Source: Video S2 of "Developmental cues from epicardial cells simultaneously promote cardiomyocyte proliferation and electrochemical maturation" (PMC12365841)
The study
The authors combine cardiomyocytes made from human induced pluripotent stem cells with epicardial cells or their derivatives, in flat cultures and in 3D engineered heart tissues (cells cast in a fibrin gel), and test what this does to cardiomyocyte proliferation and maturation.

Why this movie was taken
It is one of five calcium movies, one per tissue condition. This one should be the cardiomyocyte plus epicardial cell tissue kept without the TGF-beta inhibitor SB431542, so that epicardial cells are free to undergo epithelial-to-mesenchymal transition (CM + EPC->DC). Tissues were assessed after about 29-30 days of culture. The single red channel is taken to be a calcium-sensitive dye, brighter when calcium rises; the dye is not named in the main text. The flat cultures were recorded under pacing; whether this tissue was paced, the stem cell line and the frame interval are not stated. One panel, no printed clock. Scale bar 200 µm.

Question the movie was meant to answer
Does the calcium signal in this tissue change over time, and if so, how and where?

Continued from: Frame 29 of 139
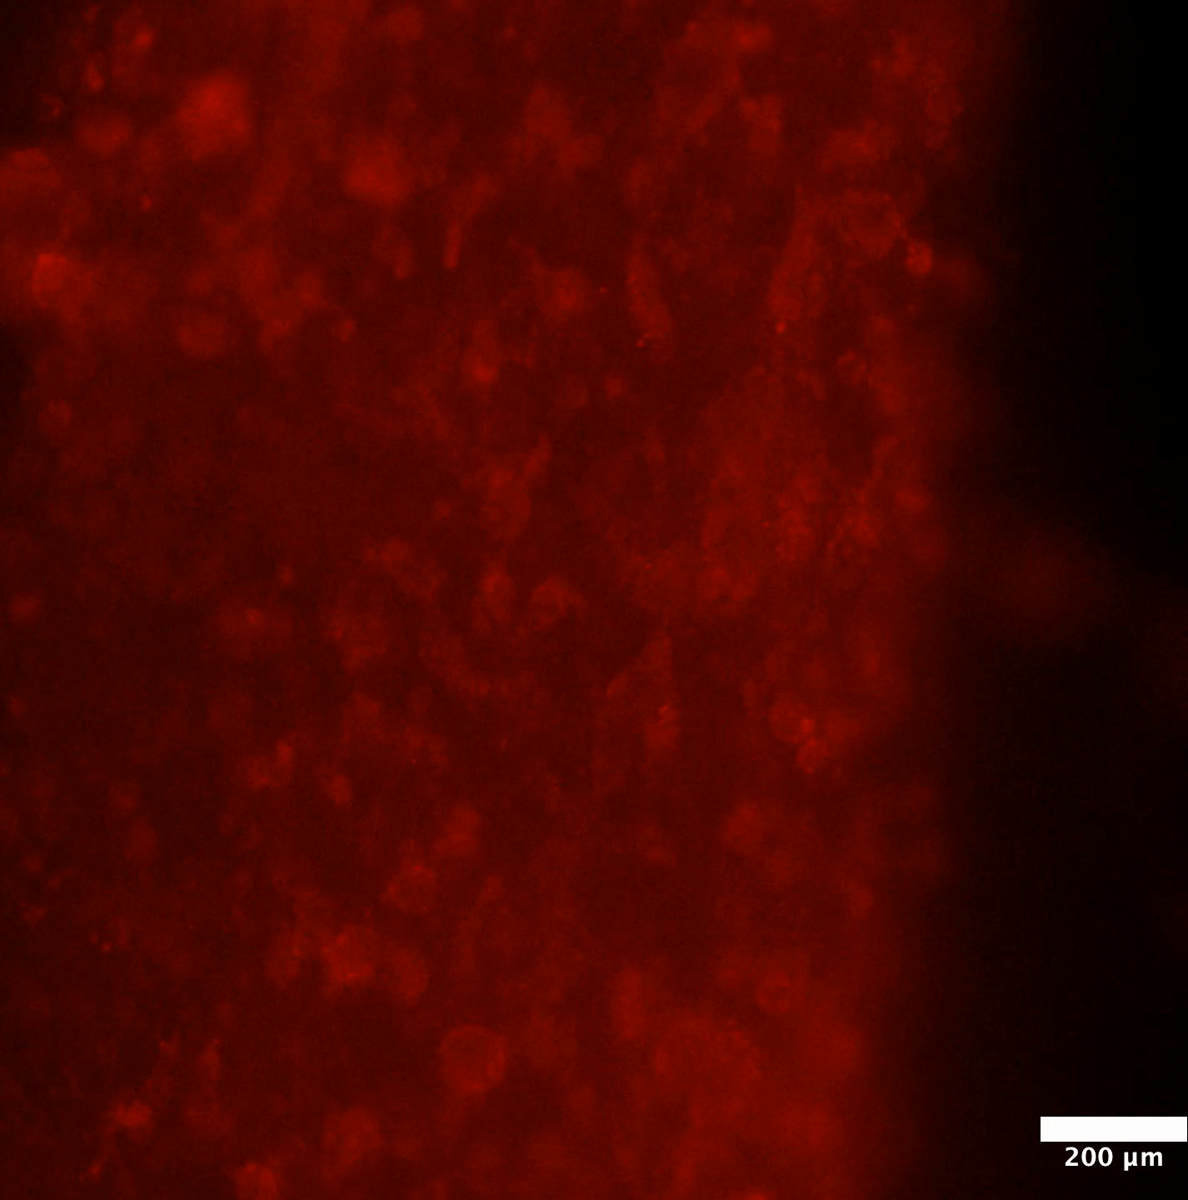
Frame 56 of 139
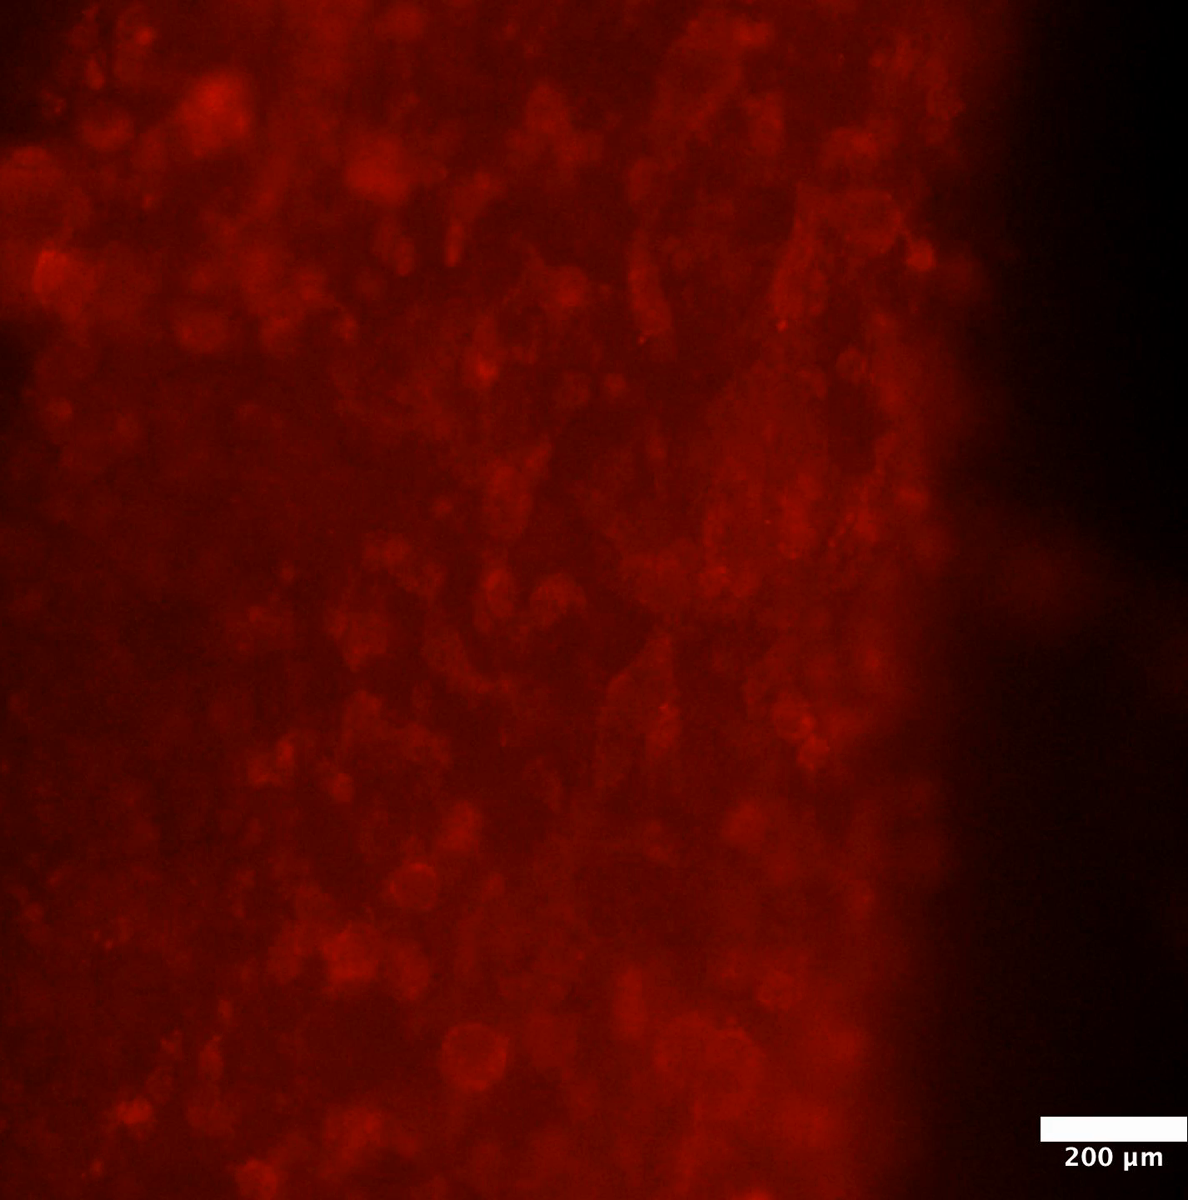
The tissue is still beating: it produces four more whole-field calcium transients, peaking near frames 33, 40, 47 and 54, and is now well into the decay of the last. Its signal jumps from a low at frame 51, most of the rise coming in a single step, crests at frames 53 to 54, then falls through frame 56. At its steepest the rise is about twice as fast as the fall. That asymmetry fits triggered calcium entry and release followed by slower clearance through SERCA and the sodium-calcium exchanger.

The peaks keep a spacing near seven frames, as steady pacing or a regular intrinsic pacemaker would produce. Clusters and the free-edge side still rise together without a visible front. The dim inner area gains proportionally less, probably because it holds fewer active cardiomyocytes or more steady out-of-focus light; weaker dye loading alone would dim it without shrinking the fractional change. Peak signal matches the earlier beats and the clusters return to within about 3 µm of their frame 29 positions, so the tissue shows no obvious bleaching, rundown or lasting displacement.

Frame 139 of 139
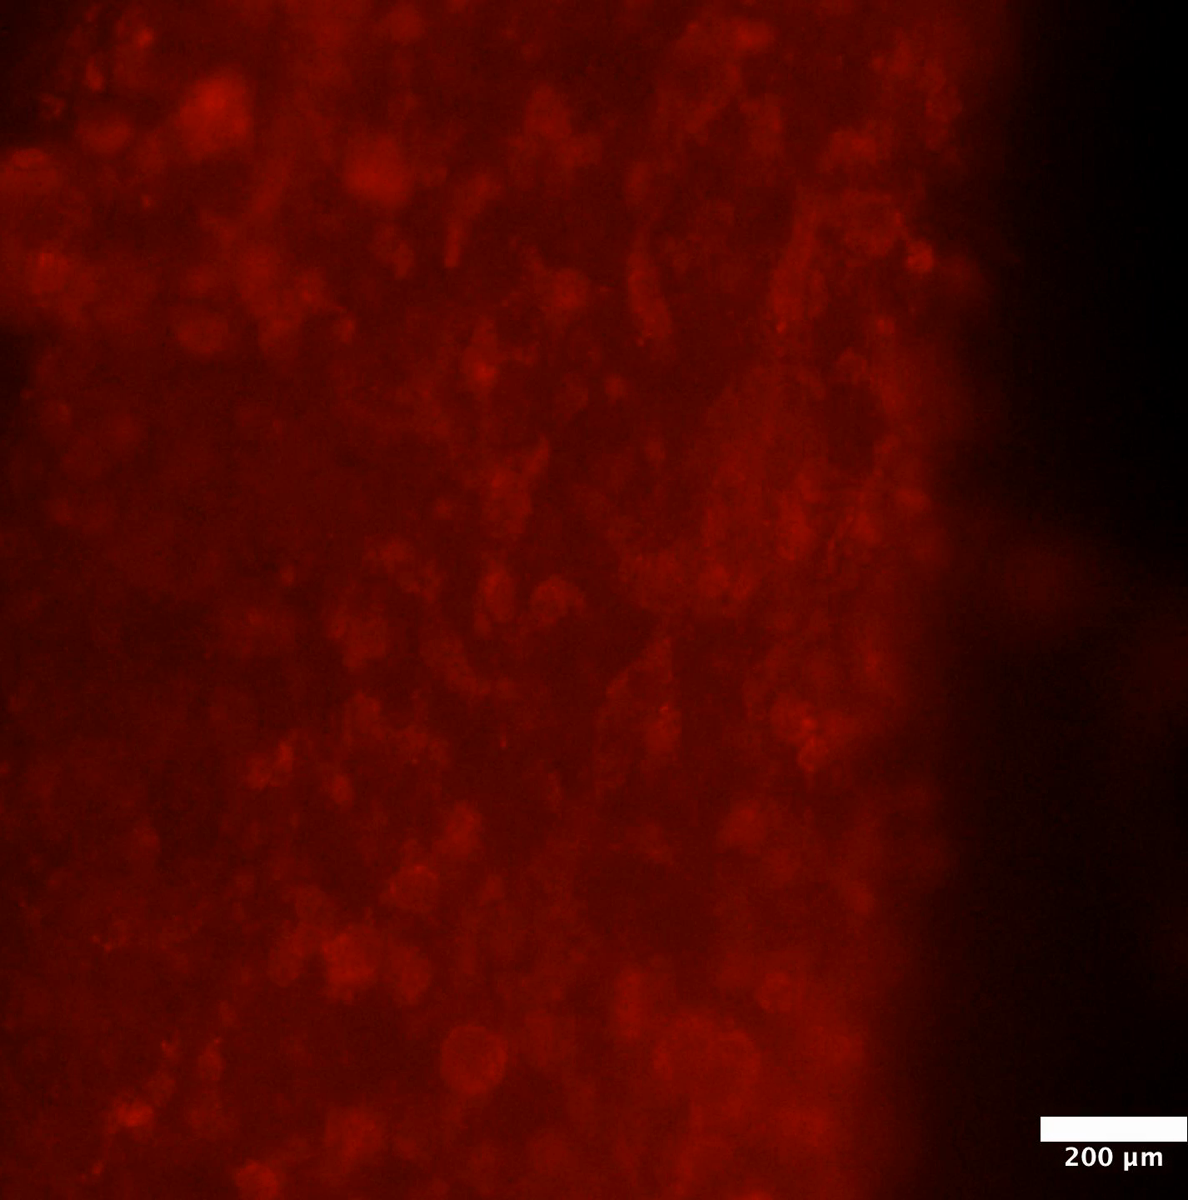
The tissue keeps beating to the end of the movie and has cleared about three-quarters of its last calcium transient. Between frame 56 and the end it fires twelve more, one about every 6.9 frames, none skipped and all of nearly equal height. The last is already high at frame 135, peaks at frame 136, eases slightly at first, then falls more clearly through frame 139. Clusters, the tissue between them and the free-edge side dim together without a visible front, while the dim inner area again changes less. This supports coupled or jointly paced cardiomyocytes taking calcium back up through SERCA and extruding it through the exchanger.

The steady height shows no rundown of the calcium transient and little dye bleaching, and the lower signal than at frame 56 only reflects later decay. The clusters swing out and back with each beat and end within about 4 µm of where they lay at frame 56, which argues against lasting drift.

So calcium in this tissue rises and falls repeatedly and nearly synchronously, but contributions from epicardial derivatives cannot be separated.

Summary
This engineered tissue beats as one coupled or jointly paced unit. In cardiomyocytes generally, an action potential admits calcium, which triggers release from the sarcoplasmic reticulum; calcium switches on contraction until SERCA and the sodium-calcium exchanger clear it. Here the signal rises and falls across the tissue 20 times in 139 frames, one beat every 6.9 frames, with peaks of nearly equal height. The frame interval is not stated, so the beat rate is unknown. The other four tissues in this study's movies show the same 6.9-frame spacing, so a shared external pacing is much more likely than intrinsic pacemaking, if all were recorded at one frame rate.

In every beat the cells swing about 16 µm along the free edge and 5–8 µm across it, then return. The swing follows the calcium signal by about 0.7 frame, a tenth of a cycle. Calcium first and movement second is the order of excitation-contraction coupling, and the repeated recovery rules out drift as the main cause.

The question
Yes, the calcium signal changes: it oscillates regularly, in clusters, between them and along the free edge. The first transient rises at frame 4, peaks at 5 and is decaying by 8; others peak at 12, 19, 26 and onward to 136. The tissue rises nearly together with no visible front, and the dim inner area changes proportionally less.

The movie answers when clearly, but where only partly. Conduction faster than the sampling would look simultaneous, and blurred depth hides single cells. Light beyond the tissue edge oscillates too, probably as scattered tissue light, so there is no clean lamp control. The unequal fractional changes and the movement in step with the signal favour calcium. The movie cannot show whether epicardial derivatives take part, and one movie per condition cannot show whether they alter calcium handling.

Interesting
1. The signal stays above half its range for about 57% of each cycle, with no flat resting phase. Slow kinetics typical of immature cardiomyocytes (PMC4055054), or beating too fast for full recovery, could explain it. I am moderately sure of the shape, unsure of the cause. Faster imaging at several pacing rates, with caffeine and SERCA inhibition, would test this.

2. The field moves almost as one body. Its direction lies about 20° off the free edge, and length within view changes by only about 0.1%, although the inner side travels slightly further than the edge (about 18 against 15 µm). Contraction elsewhere probably pulls this region, or local shortening is opposed by stiff matrix. I am fairly sure of the measurement, less of the cause. Mapping strain over the whole construct, with and without a myosin inhibitor such as blebbistatin, plus sarcomere and collagen staining, would help.

3. A rounded body near 90 µm has a brighter rim, yet its core and rim brighten by about the same fraction, nearly 40%, in each beat. That gives no support to an inactive core, although light from surrounding cells could hide one; it is probably a cardiomyocyte cluster. Confidence is low. Confocal calcium imaging, then cardiac troponin, epicardial-derivative and viability staining, would tell.

